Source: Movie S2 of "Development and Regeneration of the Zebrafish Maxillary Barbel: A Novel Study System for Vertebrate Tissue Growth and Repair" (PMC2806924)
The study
The authors describe the anatomy and development of the zebrafish maxillary barbel, a thin, whisker-like sense organ at the corner of the upper jaw, and test how it responds to amputation.

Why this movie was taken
It is part of short-term live imaging of the circulation in normal, unoperated adult barbels. The fish is a Tg(fli1a:EGFP) adult, deeply anaesthetised, with the barbel laid flat on a slide under a drop of water. This single-panel clip shows the distal tip of the barbel. It appears to be in transmitted light (differential interference contrast), so the EGFP label of endothelial cells is not seen. Dark spots are melanophores, pigment cells that usually lie in a row under the dorsal epidermis, so they help tell dorsal from ventral. A rod of connective tissue runs along the core, with vessels dorsal and ventral to it. Clips were 10 to 30 s long; the frame interval is not stated. There is no scale bar; adult barbels are roughly 50 µm wide at the tip.

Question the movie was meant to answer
Where in the barbel tip do blood cells move, if anywhere, and in which directions?

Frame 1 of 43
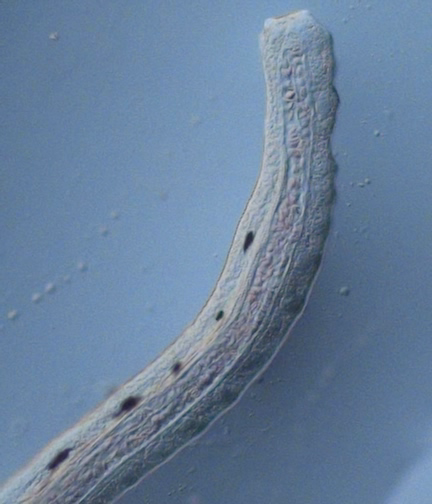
The zebrafish maxillary barbel is a sensory whisker: a sleeve of epidermis, which in adults carries taste buds, surrounds nerve, vessels and a flexible rod of connective tissue. Blood must supply this narrow appendage and return from it, so one would expect an outward and a returning path joined near the tip. The clip asks whether blood cells actually travel this far, by which route and in which direction.

Here the barbel is intact, lying flat and curved, with its blunt free end in view. Melanophores lie along the inner side of the curve, marking it as dorsal; they stop short of the tip. The opposite, ventral epidermis is thicker and bumpy toward the end, where some bumps may be taste buds, though none can be identified with certainty.

Between the sharp lines of the core, a broad, faintly pink band of crowded cells probably consists of haemoglobin-rich, nucleated red cells in a wide vessel ventral to the rod. Toward the tip, the profiles become rounder and looser, almost in file. Such crowding could mean slow or pooled blood, but one frame cannot separate moving cells from stationary ones, or some of these profiles from fixed tissue cells.

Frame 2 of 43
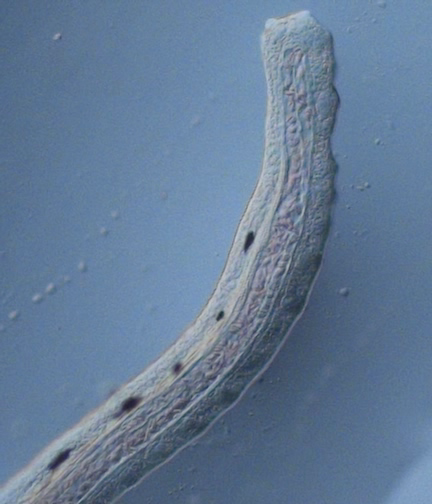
Blood cells are probably moving within the core of the barbel, right into its tip. The melanophores and the bumps of the ventral epidermis keep their places, while the pattern of cells in the ventral band has rearranged along much of its length. The rounded profiles that lay almost in file near the tip have given way to slimmer, pinkish ones, some close to the blunt end. Fixed connective tissue cells would not swap places like this while their neighbours stay put, so many of these profiles are probably red cells. A small focus change could account for part of the difference.

Zebrafish red cells are flattened ovals, so the short rods now visible in the band may be cells seen edge-on, turning as they jostle in a wide vessel. This weakens the idea of fully stagnant blood, but slow flow remains possible. No single cell can be matched between the two frames, so direction, and whether cells turn back at the tip, is still unknown.

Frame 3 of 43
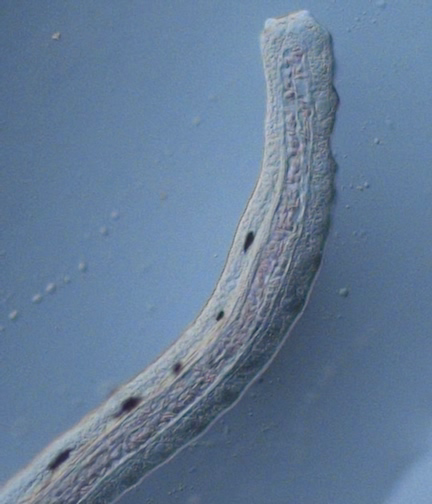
Red cells are still shifting along the ventral vessel, and the movement reaches close to the blunt end. The crowded pinkish band has rearranged again from the bend to the tip, while the melanophores, the rod borders and the texture of the dorsal tissue keep their places and sharpness. This makes the small focus change I suggested earlier a less likely explanation. The dorsal side shows no comparable turnover, so the visible traffic is confined to the ventral side of the rod for now.

Near the tip, rounded, darker cells now lie almost in file along the rod side of the core, next to a paler, cell-poor stretch. This could mean that the wide vessel gives way to narrower channels, perhaps an outgoing and a returning one, but passing gaps between cells would look the same. The cells have changed too much between frames to be matched individually, so direction and any turn at the tip remain unresolved.

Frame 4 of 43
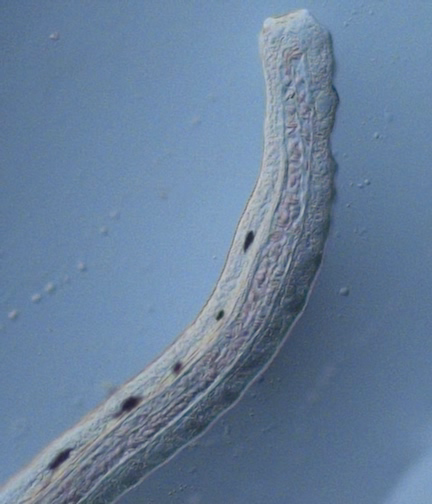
Red cells keep moving through the ventral vessel, and near the tip they now occupy the stretch that was pale and cell-poor a frame ago. Pinkish cells lie there on the epidermal side of the core, alongside the file on the rod side. That pale stretch was therefore probably a plasma gap in a blood-filled space rather than solid tissue. The two groups converge on slim, pinkish cells just short of the blunt end, an arrangement that would suit a hairpin turn between an outgoing and a returning path. It would equally suit one wide, blind-ended vessel with cells along both walls, since no cell is seen crossing.

Nearer the base, the band remains packed but has rearranged again, with more cells now lying lengthwise. They may be turning in the flow, although crowding alone could also align them. The melanophores and rod borders stay fixed, and no cell traffic is evident dorsal to the rod. Flow direction is still unresolved.

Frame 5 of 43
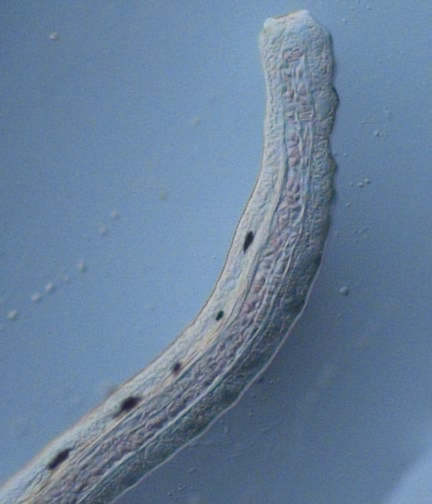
Blood in the wide ventral vessel is returning toward the base. Nearer the base the cells reshuffle too much to be followed one by one, but taken together over these first frames their pattern is displaced toward the base by roughly two-thirds of the barbel's tip width per frame. That makes the crowded band most likely a vein draining the tip.

In the tip itself, smoothly outlined cells lie in file on the rod side, whereas a few profiles on the epidermal side and just short of the blunt end are broken into fine stripes. Stripes could come from video combining two slightly different moments of a moving cell, or from flattened cells seen edge-on, so they are weak evidence for speed. A similar striped patch lies on the epidermal side of the band at the bend, beside rounder cells along the rod; uneven flow within one vessel would explain it.

No comparable traffic appears dorsal to the rod. The outgoing path is not yet identified, and no cell is seen turning at the tip.

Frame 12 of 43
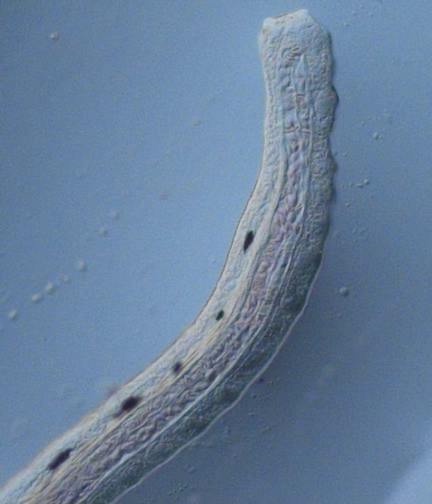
Circulation through the ventral blood space persists without any net filling or emptying, and its return limb now extends to the tip. Over the frames so far, the pattern of cells in the rod-side file of the tip is displaced toward the base by about half the barbel's width per frame, and the crowded band at the bend and nearer the base moves the same way. Blood leaving the tip at this rate must be replaced, which argues against a dead end or cells rocking to and fro, and implies an outgoing path. The epidermal-side file in the tip is the likely candidate, although its own direction is not yet clear. Just short of the blunt end cells come and go without piling up.

At the bend, striped profiles recur on the epidermal side of the band, beside smoother cells along the rod. That side does advance faster than the rod side, but both advance toward the base, so the contrast is between faster and slower streams of venous return rather than between artery and vein.

The crowded band keeps its width, and no comparable traffic is evident dorsal to the rod.

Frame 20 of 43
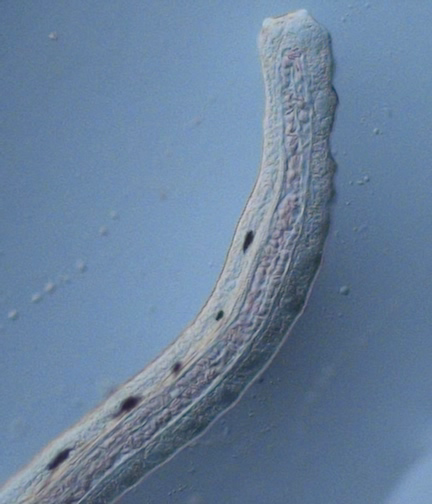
Red cells reach the very end of the blood space along the epidermal side and leave along the rod side. Over the frames so far, the pattern in the epidermal-side file of the tip advances toward the blunt end by about a third of the barbel's width per frame, while the rod-side file moves toward the base, somewhat faster. The outward movement is the weaker of the two measurements, but opposed streams are what a hairpin between a small artery and a draining vein would produce. Cells lie across the distal end and on both sides just below it, where the space looked paler at frame 12, although no individual cell can be followed around the turn. That end changes from frame to frame as cells and plasma gaps pass, rather than filling steadily.

Nearer the base, the band has kept its width and crowding while its cells continue toward the base, so delivery and removal remain balanced.

At the bend, cells on the epidermal side are now rounded and mostly smooth in outline, so striping there is intermittent even though this stream keeps flowing toward the base. No comparable traffic appears dorsal to the rod.

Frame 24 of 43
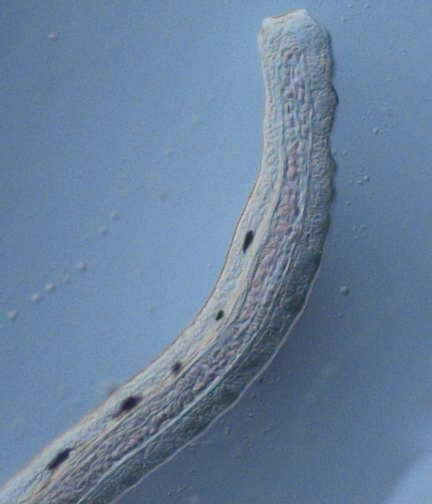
The circulation is holding steady: red cells keep exchanging along the whole ventral blood space without net filling or emptying. Near the base the band is as wide and crowded as before, with its cells reshuffled; these few frames alone do not measure its direction, but the return toward the base seen earlier gives no sign of having stopped.

In the tip, the cells now lie in two fairly distinct files, one on the rod side and one on the epidermal side, with cells curving across the distal end. The pale line between the files changes much less from frame to frame than the cells on either side, so it is probably a wall separating two channels rather than plasma between cells hugging opposite walls. This fits the opposed streams already measured, outward on the epidermal side and back on the rod side.

Striped profiles reappeared briefly on the epidermal side of the tip, then gave way to smoother ones. Pulsing arterial flow could do this, but so could video sampling or cells turning edge-on, and no heartbeat rhythm can be read here. No single cell can be followed around the end, and no comparable traffic appears dorsal to the rod.

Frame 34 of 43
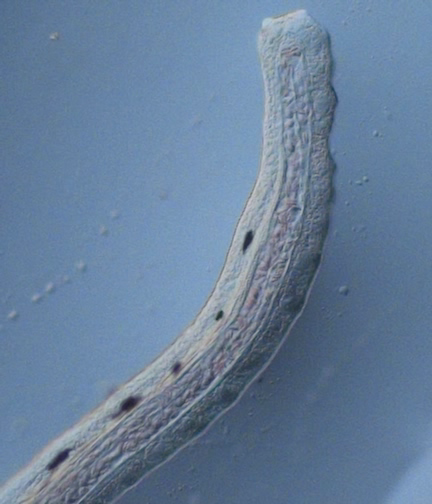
The ventral blood space remains perfused to the tip, with blood still flowing toward the base in the wide vessel over this interval. The stretch just below the end holds fewer cells in this frame than at frame 24, but cell number there jumps from one frame to the next, so this is a gap in the stream passing through rather than a lasting thinning or a failing supply. The band nearer the base is as wide and crowded as before.

With fewer cells in the way, the pale line below the end remains in place between the two sides. Its persistence while cells come and go supports a wall between two channels: the epidermal-side stream, whose pattern moves toward the end, and the rod-side stream, whose pattern moves back. A striped profile lies across the end itself, where a cell rounding a hairpin would be, but fine strokes recur at this spot in many frames and may partly be the vessel's end wall, so they do not show how fast that cell moves.

No single cell can be followed around the turn, and no comparable traffic appears dorsal to the rod.

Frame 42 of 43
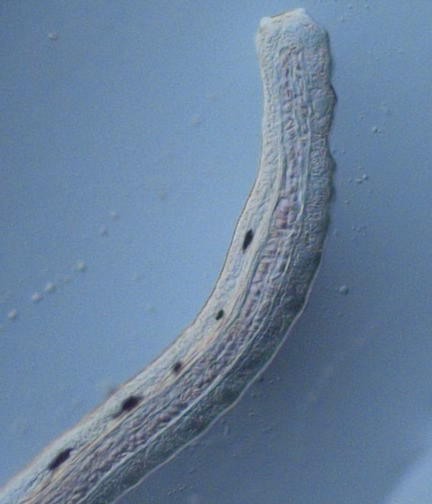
Red cells occupy the tip again in two files up to the distal end, so the sparse stretch at frame 34 was only a passing gap; over this interval such gaps opened and closed repeatedly. The pale line still separates the files. The accumulated movement remains opposed, toward the blunt end on the epidermal side and toward the base on the rod side, which supports two channels joined by a hairpin. Nearer the base the vessel is as wide and crowded as before and still flows toward the base, so inflow and outflow appear balanced.

At the bend, the rod-side cells are stacked crosswise like rungs, where striped profiles lay at frame 34. They may be cells of the slower rod-side stream, which over the clip so far advances toward the base at little more than half the pace of the epidermal side. A straight edge across the whole vessel just above them looks like a recording effect, however, so the stack is poor evidence for queuing.

The clip therefore supports an outgoing and a returning stream to and from the tip, both ventral, with no traffic evident dorsal to the rod.

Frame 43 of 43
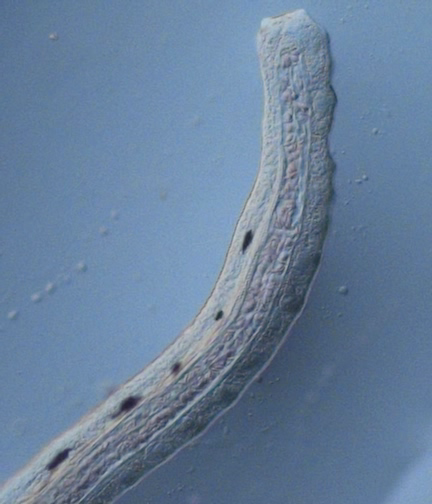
Red cells are still being exchanged along the ventral blood space in the last frame, so the circulation ends the clip as active as it began. The crosswise stack on the rod side of the bend has dispersed within one frame into a looser crowd of rounded and oblique profiles, so those cells were not stuck. The straight edge above them remains in the same place, which supports its being a recording effect rather than a cell.

Beyond the bend, rounded cells form a rod-side file that thins toward the tip, with a small cluster at the distal end. The epidermal-side file is sparser and the pair of files less distinct, probably because cells arrive unevenly spaced.

The melanophores and rod stay in place, and no comparable traffic appears dorsal to the rod. Single cells change too much between frames to be matched, but the whole clip taken together gives the directions: outward along the epidermal side of the tip, with moderate confidence, and back along the rod side into the wide ventral vessel, which flows toward the base, with good confidence. No cell is seen making the turn.

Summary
The barbel is a thin sensory whisker whose epidermis, nerve and connective tissue depend on blood carried along its core. Nucleated red cells travel in a wide space ventral to the rod, densely packed near the base and looser, almost in file, toward the tip. Cell positions change in every frame while melanophores and rod borders stay put, so blood cells are moving rather than tissue. Pooled over the clip, the wide vessel flows toward the base. In the tip, two files are separated by a pale line that changes little, probably a wall: the epidermal-side file moves outward by about a third of the barbel's width per frame, and the rod-side file returns by about half a width. They probably join in a hairpin just short of the blunt end. Red cell number there jumps from frame to frame without a trend, and the basal band keeps its crowding, so inflow and outflow appear balanced. The frame interval is unknown, so these are not speeds in time.

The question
Largely answered. Red cells move along the whole ventral blood space, nearly to the blunt end. Single cells cannot be matched between frames, because they move farther than their spacing, but the shared displacement of the cell pattern gives directions. Return toward the base, along the rod side of the tip and through the wide vessel, is well supported; the companion clip of a barbel shaft likewise shows the wide ventral vessel flowing toward the base. Outward flow on the epidermal side of the tip is supported less strongly. No cell is seen turning. Where the outgoing vessel runs nearer the base is unresolved: a narrower lane beside the rod there is a candidate, but its direction could not be measured. No comparable traffic appears dorsal to the rod, although slow or sparse flow could be missed. The companion fluorescence clip of a barbel tip shows an endothelial tube on that side, which its caption describes as lacking blood flow and a putative lymphatic.

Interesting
1. Red cell number at the tip varies from frame to frame while the basal band stays full. Cells may enter the narrow channels unevenly, or flow may pulse; this clip shows no rhythm that would decide. High-speed imaging with the heartbeat recorded, at several anaesthetic doses, would separate these.

2. The ventral vessel is very wide for so thin an appendage, and its flow toward the base makes it most likely a vein. At the bend its epidermal side advances faster than its rod side, so the stream is uneven, or two streams overlap. It could be a low-resistance reservoir, or perhaps help stiffen the barbel; anaesthesia or lying flat might also distend it. Vessel width and barbel stiffness could be compared under light and deep anaesthesia.

3. Melanophores stop short of the perfused tip. The tip may be younger tissue not yet colonised, or unsuitable for pigment cells. One barbel makes this tentative; surveying many fish and following labelled melanophores during growth would test it.

